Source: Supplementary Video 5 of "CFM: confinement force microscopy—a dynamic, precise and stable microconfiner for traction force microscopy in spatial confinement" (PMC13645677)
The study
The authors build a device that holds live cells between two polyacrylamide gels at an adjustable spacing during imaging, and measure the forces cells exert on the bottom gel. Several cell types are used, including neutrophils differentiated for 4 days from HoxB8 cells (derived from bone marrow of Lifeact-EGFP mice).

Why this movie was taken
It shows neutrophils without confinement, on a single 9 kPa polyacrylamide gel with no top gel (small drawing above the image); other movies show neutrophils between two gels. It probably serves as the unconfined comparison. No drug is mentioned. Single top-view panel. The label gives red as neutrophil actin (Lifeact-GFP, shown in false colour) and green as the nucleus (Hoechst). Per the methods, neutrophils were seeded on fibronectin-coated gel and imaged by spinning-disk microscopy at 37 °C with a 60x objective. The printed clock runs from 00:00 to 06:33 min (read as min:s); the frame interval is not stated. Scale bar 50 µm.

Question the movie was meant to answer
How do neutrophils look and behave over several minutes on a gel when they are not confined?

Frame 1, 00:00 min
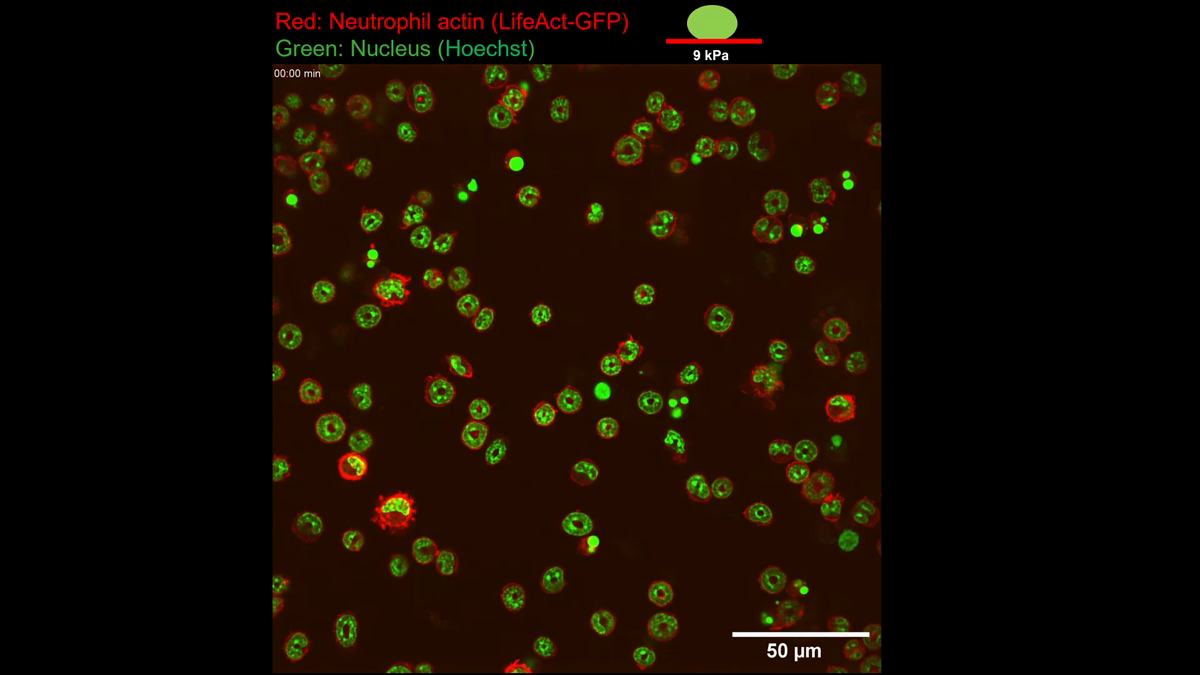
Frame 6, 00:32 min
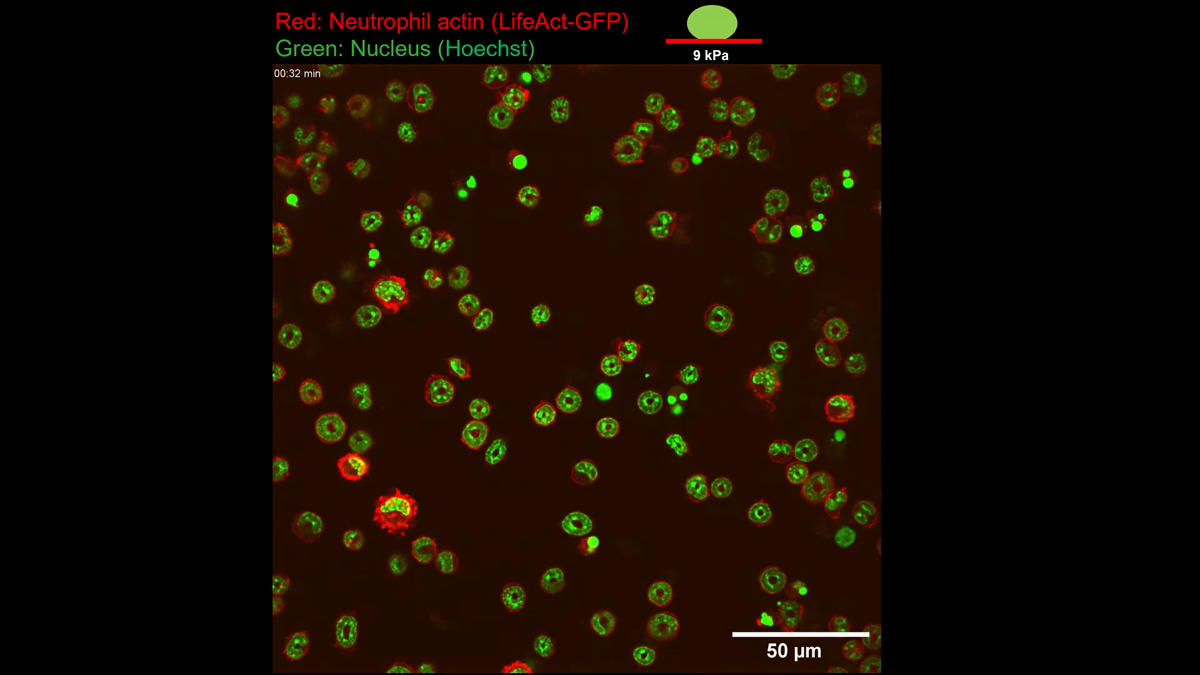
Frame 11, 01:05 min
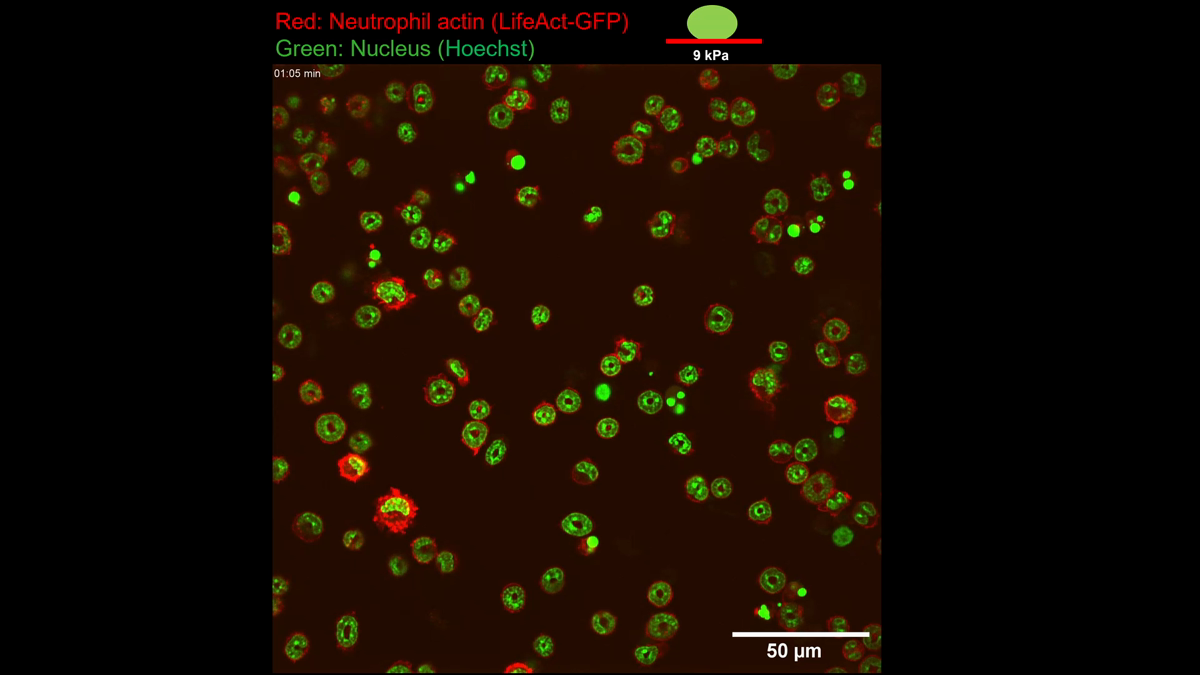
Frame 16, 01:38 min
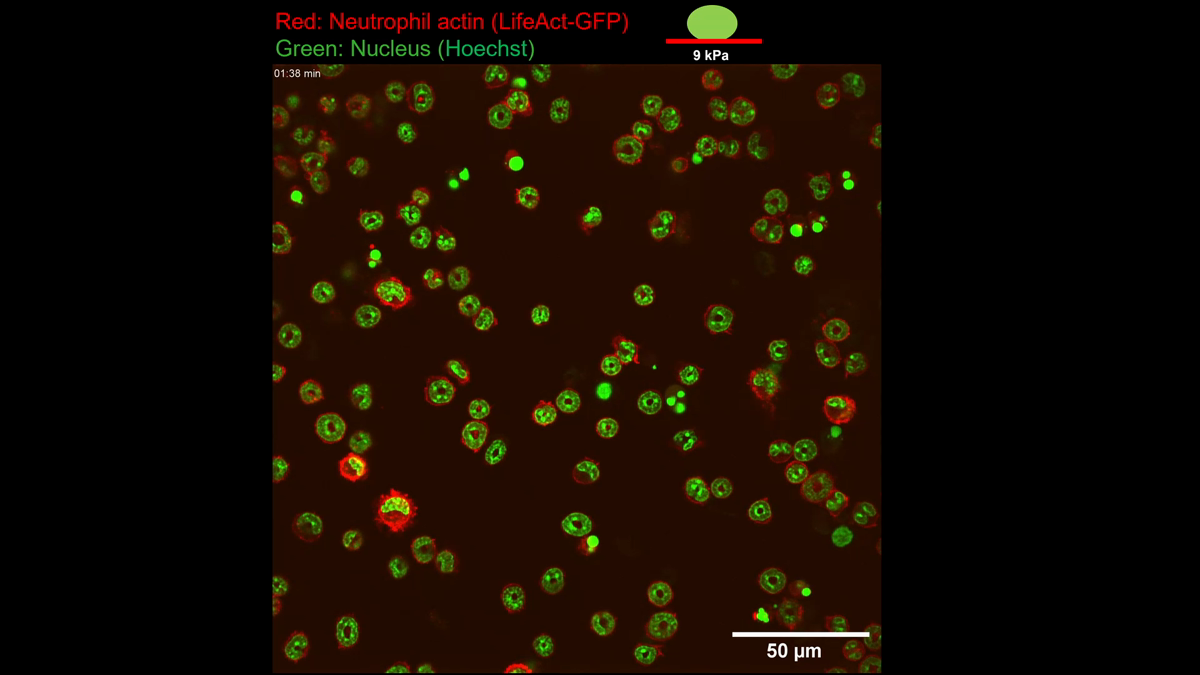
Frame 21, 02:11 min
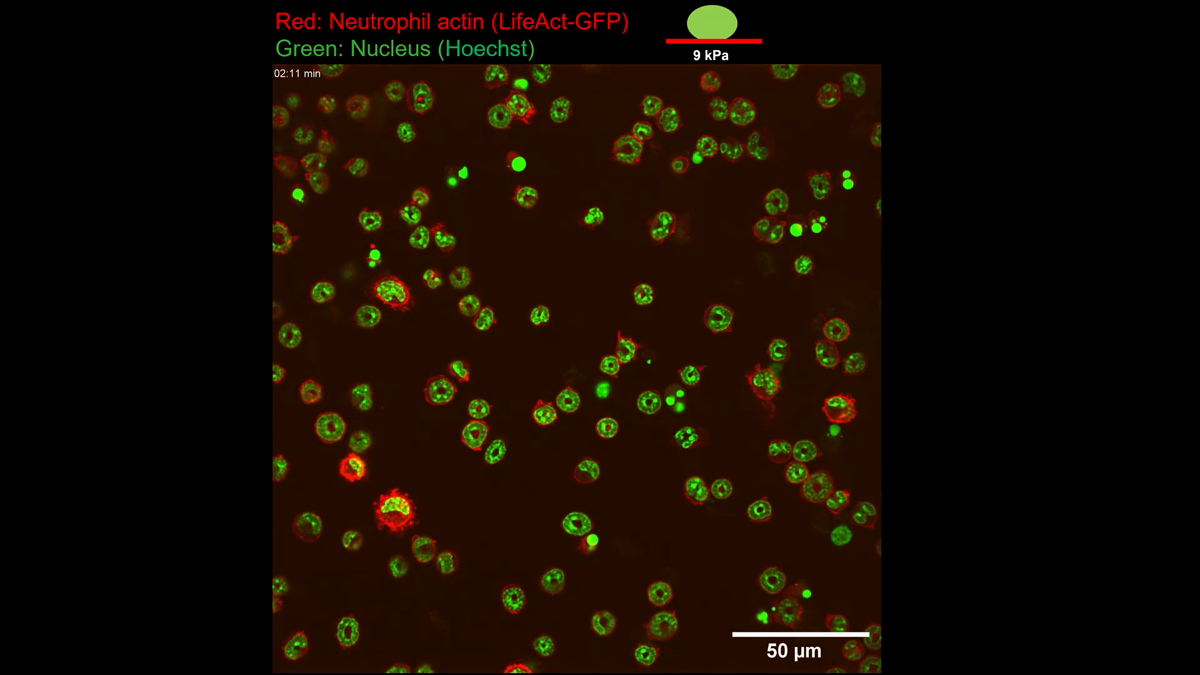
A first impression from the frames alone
Round, unspread live cells hold position better than dead bodies on the same gel. Frames show most round cells with an even Lifeact cortex ending close to where they began, while several condensed, presumed apoptotic bodies drift by several micrometres, in different directions. Stage drift cannot explain opposite directions. Inference: quiet cells may be tethered by a small adhesive footprint, microvilli or integrin clusters below the focal plane, so lack of travel need not mean lack of grip. Larger size and weight of live cells, or bodies sitting higher in the medium, could also explain the difference.

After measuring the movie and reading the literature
Live neutrophils stay anchored; some dead ones drift
In one film of neutrophils on an open fibronectin-coated gel, 79 of 90 tracked live cells moved less than 2 µm in six and a half minutes, less than loose cells are estimated to wander by heat motion, while 7 of 13 dying cells moved further and 6 stayed almost as still as the live ones.

Most neutrophils in this film barely travel. Only 13 of the 62 frames are distinct, about 33 s apart. Of 90 tracked live cells, 79 move under 2 µm in 6.5 minutes, median 0.67 µm; stage drift is at most about 0.25 µm. Thirteen dead units with condensed nuclei have a median of 2.45 µm, and 7/13 exceed 2 µm against 11/90 live cells (p=0.0014). Directions differ, so the stage is not responsible.

The first reader's contrast is too clean, however. Six of 13 dead units stay within 2 µm, five of them as still as live cells, while three live cells crawl about 5.6 µm. Limiting live cells to those with small nuclei removes significance. Attached against loose describes the film better than live against dead.

Does stillness mean grip? The direct tests, beads, passivated gel, integrin blockade, flow and contact-plane imaging, do not exist here. I compared motion with an estimate for a loose 10 µm cell resting on the gel: 87/90 live cells move less than 95% of simulated loose cells, and 71/90 still do under deliberately sluggish assumptions. Size and weight are therefore poor explanations. Quiet live nuclei turn about 2° per step against about 20° expected, but one gliding dead nucleus also turns little, so rotation proves nothing alone. Step size also fails to sort every dead cell: pinned 26 jitters, while 61 and 100 drift in small steps. Loose dead cells probably move by thermal motion with weak local flow, and some leave focus, although sharpness does not predict movement.

What holds the live cells is untested. Microvilli, integrin clusters and fibronectin dependence are speculation; non-specific sticking would look the same.

The source uses this film only for nuclear shape, but Supplementary Fig. 1a plots stress under unconfined neutrophils on 9 kPa gel, n=68, so population-level grip is already shown. The nearest other paper is PMC10330213, with traction of neutrophils on similar gels. No other movie could test the contrast (0 of 4 suitable).

One lead remains. Dead cells with less surrounding Lifeact drift further (rho -0.75, n=13, neighbours excluded), though pinned 29 and B overlap with drifters. It was found after the fact, in one film. Annexin V, size-matched beads and contact-plane imaging would test it. Interest is low: the behaviour is real but ordinary.

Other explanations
1. Larger size or weight alone holds live cells: about 7%. Against: gravity and size are in the thermal estimate, yet 71-87 of 90 live cells lie below it. For: size-limited comparisons lose significance, and live nuclear area correlates with stillness (rho -0.46), though small nuclei include crawlers.
2. Dead bodies sit higher in the medium: likely contributes (50%). For: 61 leaves focus and returns; 86 is dim and ends blurred. Against as sole cause: sharp 36/38 and the sharp lobe of 30/31 also move, and image sharpness does not predict net movement (rho -0.21, p=0.48, n=13). It does not explain live stillness.
3. Local flow or convection: likely contributes (50%). For: seven movers average -3.1±1.1 µm in y; 30/31, 86 and 100 have lag-1 step correlation 0.33-0.43. Against one uniform flow: mean pairwise step correlation 0.05.
4. Stage drift or tracking artefact: excluded for the main result.
5. Lobes moving inside stationary dead cells: true for 26 and 107, partly 76; cannot give 6-10 µm travel.
6. Non-specific sticking instead of integrin grip: not excluded, about 30%, as a form of attachment.
7. Crowding: unlikely; isolated cells 56 and 57 are equally still.

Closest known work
Nearest: PMC10330213 (opened): unstimulated human neutrophils settle 15 min on fibronectin-coated 1.5 or 10 kPa polyacrylamide and exert traction. Same: neutrophil grip on a soft fibronectin gel. Different: adherent cells were selected, and passages read do not compare dead cells or motion against the thermal limit.
PMC13645677 (source, opened): same cells, gel and condition; plots traction, not live/dead motion.
PMC5491521 (opened): adhering bacteria show confined Brownian motion from multiple reversible tethers; same logic, different objects and nanometre scale.
PMC9102476 (opened): HoxB8-derived neutrophil adhesion to ICAM1 and macrophage adhesion to fibronectin; no motion or death test in passages read.
PMC3589696 (opened): review of β2 integrins and neutrophil apoptosis; no drift or detachment measurement in passages read.
Seen only as hits, not opened: PMC8230032, PMC13276846.
Left as new: only the side-by-side live/dead displacement count and the post hoc link between remaining Lifeact signal and stillness of dead cells.

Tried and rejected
Rigid drift (≤0.25 µm). One uniform flow (mean pairwise step correlation 0.05). Purely Brownian movers: incomplete, three movers show persistent steps. Rotation as a stand-alone attachment test: fails on dead body 100 and is unusable for featureless 61. Step MSD as a sorter of dead cells: fails on 26, 61 and 100. Image sharpness as the explanation of movement: not significant. Lobe rotation of 30/31 in a check discarded for merged tracks, redone in a check. Stillness in confined Video 3 not used, because matching was inconsistent. Searches found no paper tracking live against dead neutrophils on gels.

